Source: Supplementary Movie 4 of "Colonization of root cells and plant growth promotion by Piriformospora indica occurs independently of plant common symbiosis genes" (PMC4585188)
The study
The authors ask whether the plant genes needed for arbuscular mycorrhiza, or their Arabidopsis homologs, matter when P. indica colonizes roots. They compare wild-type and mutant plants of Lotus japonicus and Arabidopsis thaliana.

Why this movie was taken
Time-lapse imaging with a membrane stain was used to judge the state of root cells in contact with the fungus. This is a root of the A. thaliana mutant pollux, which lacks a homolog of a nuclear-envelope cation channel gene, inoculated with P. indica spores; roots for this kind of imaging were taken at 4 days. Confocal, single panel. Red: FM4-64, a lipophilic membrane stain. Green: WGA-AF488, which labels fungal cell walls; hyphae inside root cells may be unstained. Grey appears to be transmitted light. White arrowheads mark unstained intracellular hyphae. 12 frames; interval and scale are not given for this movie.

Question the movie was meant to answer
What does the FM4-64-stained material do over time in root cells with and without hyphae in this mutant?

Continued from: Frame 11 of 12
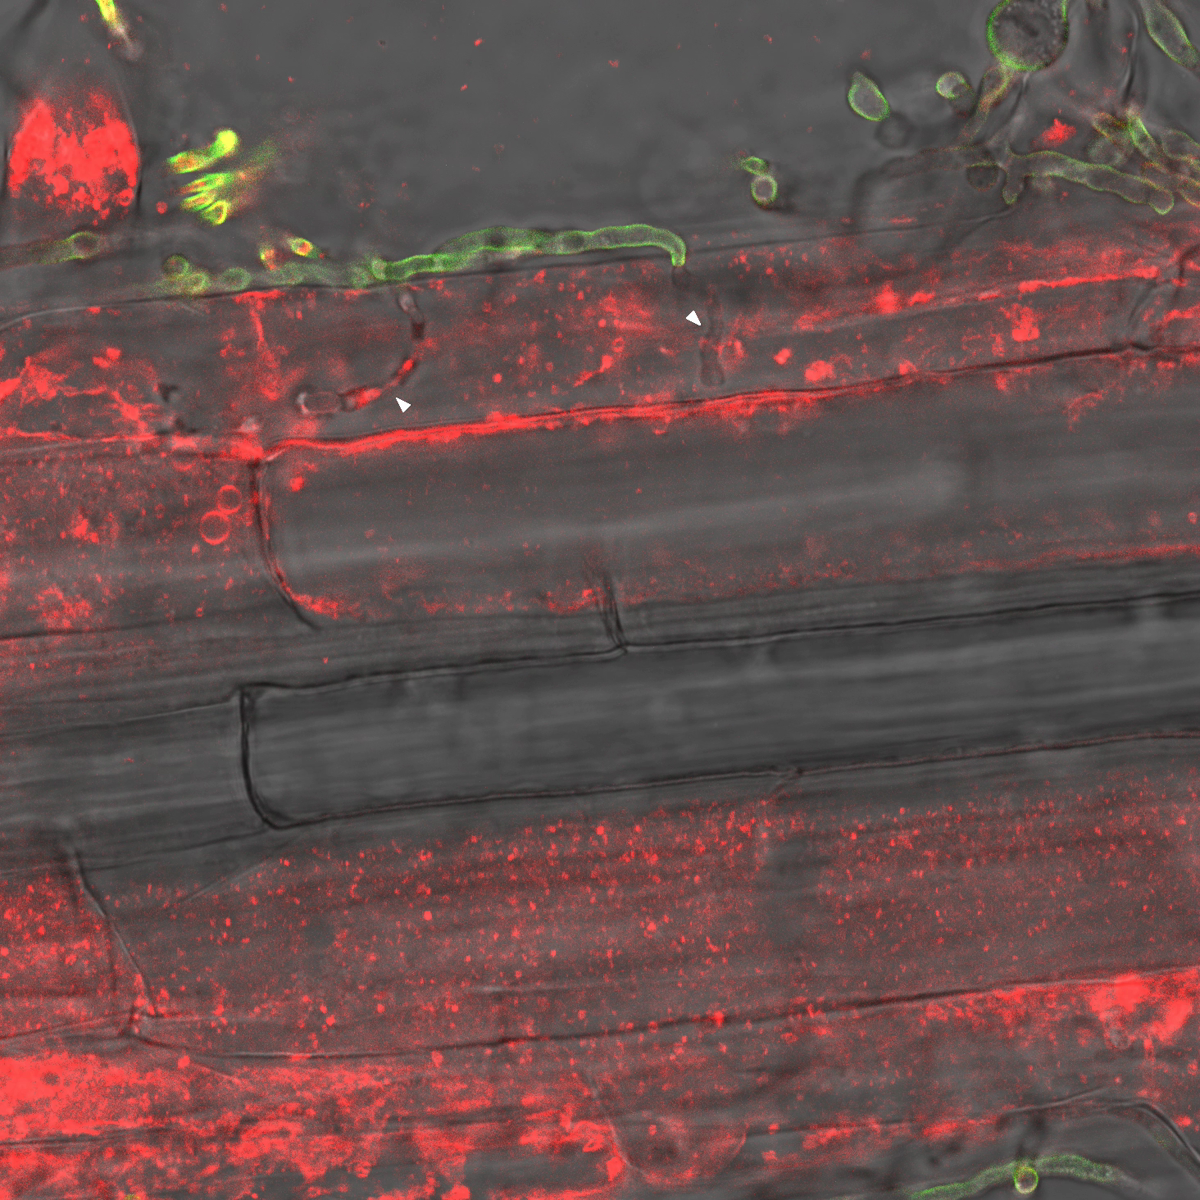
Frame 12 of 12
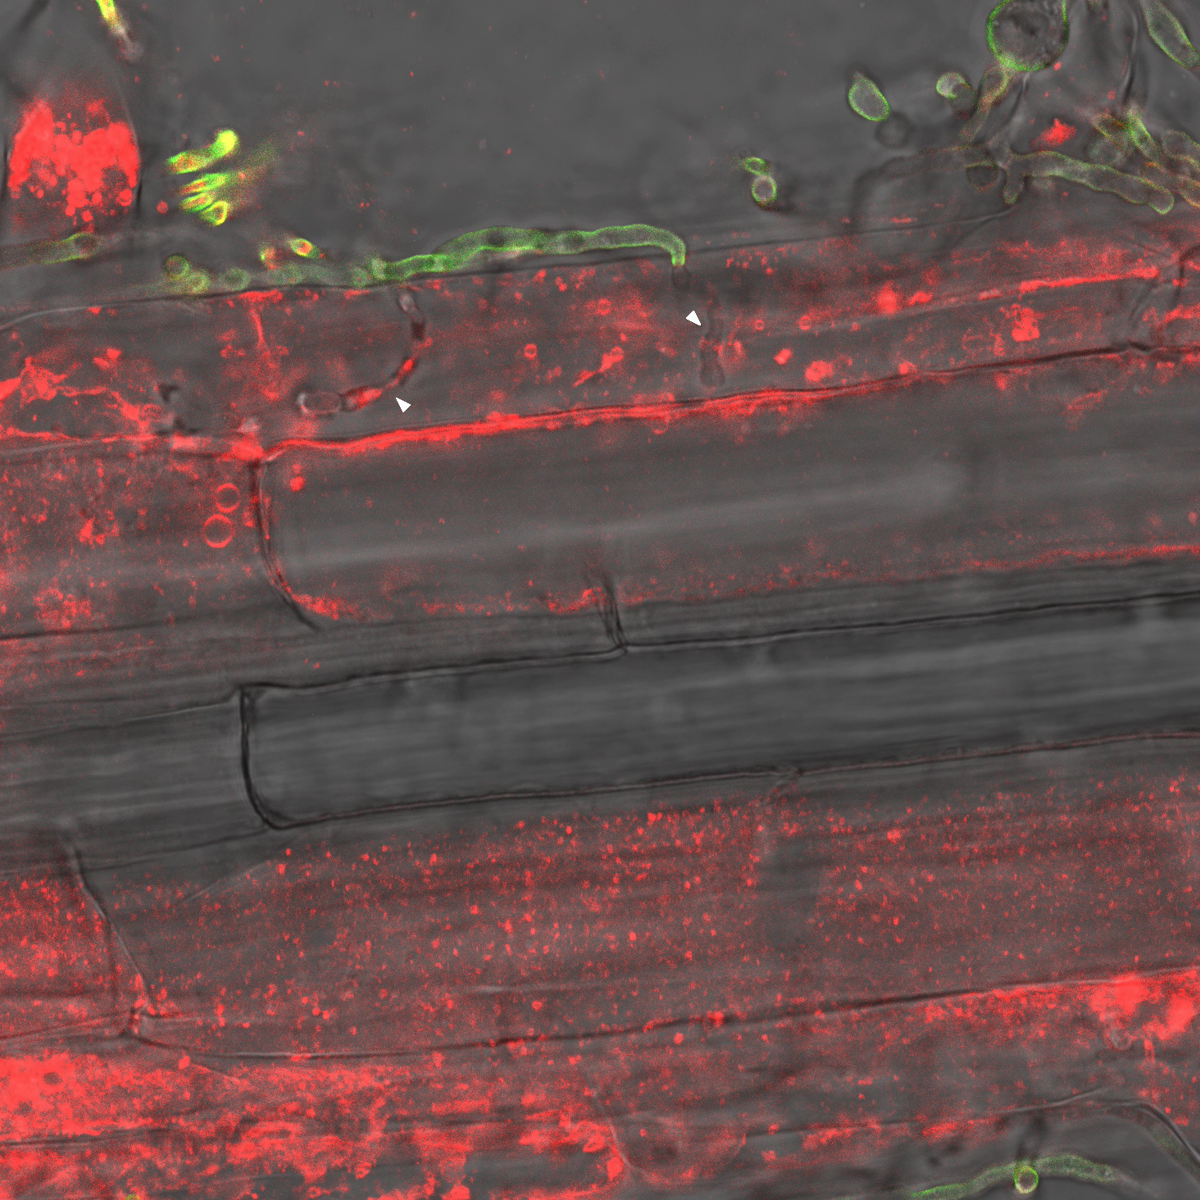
The far-side cells reshuffle their small membrane compartments for the eleventh and last interval. FM4-64 puncta form another pattern around the same clear patch, and the group gathered along the lengthwise wall has thinned while the bright body there stays, which supports transient crowding over aggregation. The protruding surface cell again changes its lower edge, where round vesicles stand out more separately.

The invaded cell is as active as before. A bright ring-like vesicle has appeared between the hyphae at a site with no such ring one frame ago, another ring touches the main clump, and small rings now stand along the stained strand beyond the right hypha. The underlying strand, wall lining and large clumps remain fixed and neither hypha has visibly advanced. In the unmarked cell beneath, the paired rings have come slightly apart, so their contact was not a step toward fusion.

Across the movie, then, small membrane bodies keep moving in cells with and without a marked hypha, and fixed coarse masses also occur in both. Continued traffic beside the fungus fits an invaded *pollux* cell that is still alive. Without a viability stain this is not proven, and one root cannot settle whether POLLUX matters.

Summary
A *pollux* root hosts *P. indica* on its surface and inside its outer cell layer. WGA labels the chitin walls of surface hyphae but stops where two hyphae enter root cells. In barley, such unstained hyphae lie in living cells that have internalised FM4-64, probably still wrapped in host membrane (PMC3192844). The frame interval is not given, so timing is by frame number.

Small FM4-64 bodies moved throughout frames 1–12 in far-side cells without a marked hypha, in the cell beneath the invaded layer, and between the two hyphae. There, rings and compact bodies appeared at new sites in every interval; on average 43% of stained spots kept their place from one frame to the next, against about 35% in the far-side cells. The protruding surface cell also kept reshaping its contents, most strongly around frames 5–6.

The strand, wall lining and large clumps near the hyphae barely moved from frame to frame, and movement was lower around them, notably beyond the right hypha. Coarse masses in the outermost far-side cells were equally still. Between frames 1 and 12 the broad clump between the arrowheads thinned and the strand lost lower branches. Fungal outlines also changed sharpness, so slow focus drift probably contributed. Neither hypha visibly advanced.

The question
Stained material keeps moving in cells with and without hyphae. In both it consists of mobile small vesicles beside stationary coarse masses, so the masses do not separate invaded from uninvaded cells. Frames 3–5, 7–8 and 11–12 show vesicles changing place next to the fungus.

Companion movies help. In a wild-type root at the early stage, vesicles likewise move around the intracellular hypha and in a neighbouring cell, beside fixed clumps. In the later wild-type stage 86% of spots near the fungus stay in place, and in a dying cell of an uncolonized root 83% do. The *pollux* cell resembles the early stage, so it is probably alive. This fits the known sequence of colonizing living cells first and cell-death-associated growth later (PMC4620400). Diffusion, differences in magnification and sampling, focus drift and the missing viability stain limit this. One mutant cell resembling one wild-type cell suggests that POLLUX is not needed to keep the invaded cell active, but does not prove it.

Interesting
1. FM4-64 lies in two bright bodies along the left intracellular hypha, and a thin stained bridge between them becomes clearer over frames 5–8 and remains to frame 12. It could mark host membrane around the hypha, fungal membrane or contents, or the hypha coming into focus. Confidence is low because the hypha also sharpened in transmitted light. Z-stacks with an Arabidopsis plasma-membrane GFP line would separate these.

2. The unmarked neighbour contains two large ring-like vesicles that shift and touch without fusing (frames 6–12), among puncta that turn over as fast as on the far side. They are probably large vesicles or vacuolar membrane bodies in an active cell. I am confident of the persistence, less so of their identity. A tonoplast marker and z-stacks would test it.

3. Still masses and moving vesicles share the invaded cell. The masses may be anchored cytoplasm, harmless aggregates, or the first patches of decline before the cell-death stage. Confidence is low, since similar masses occur without a marked hypha. Following the same cells for days in wild type and *pollux*, with fluorescein diacetate and propidium iodide, would test whether the still fraction grows before death.

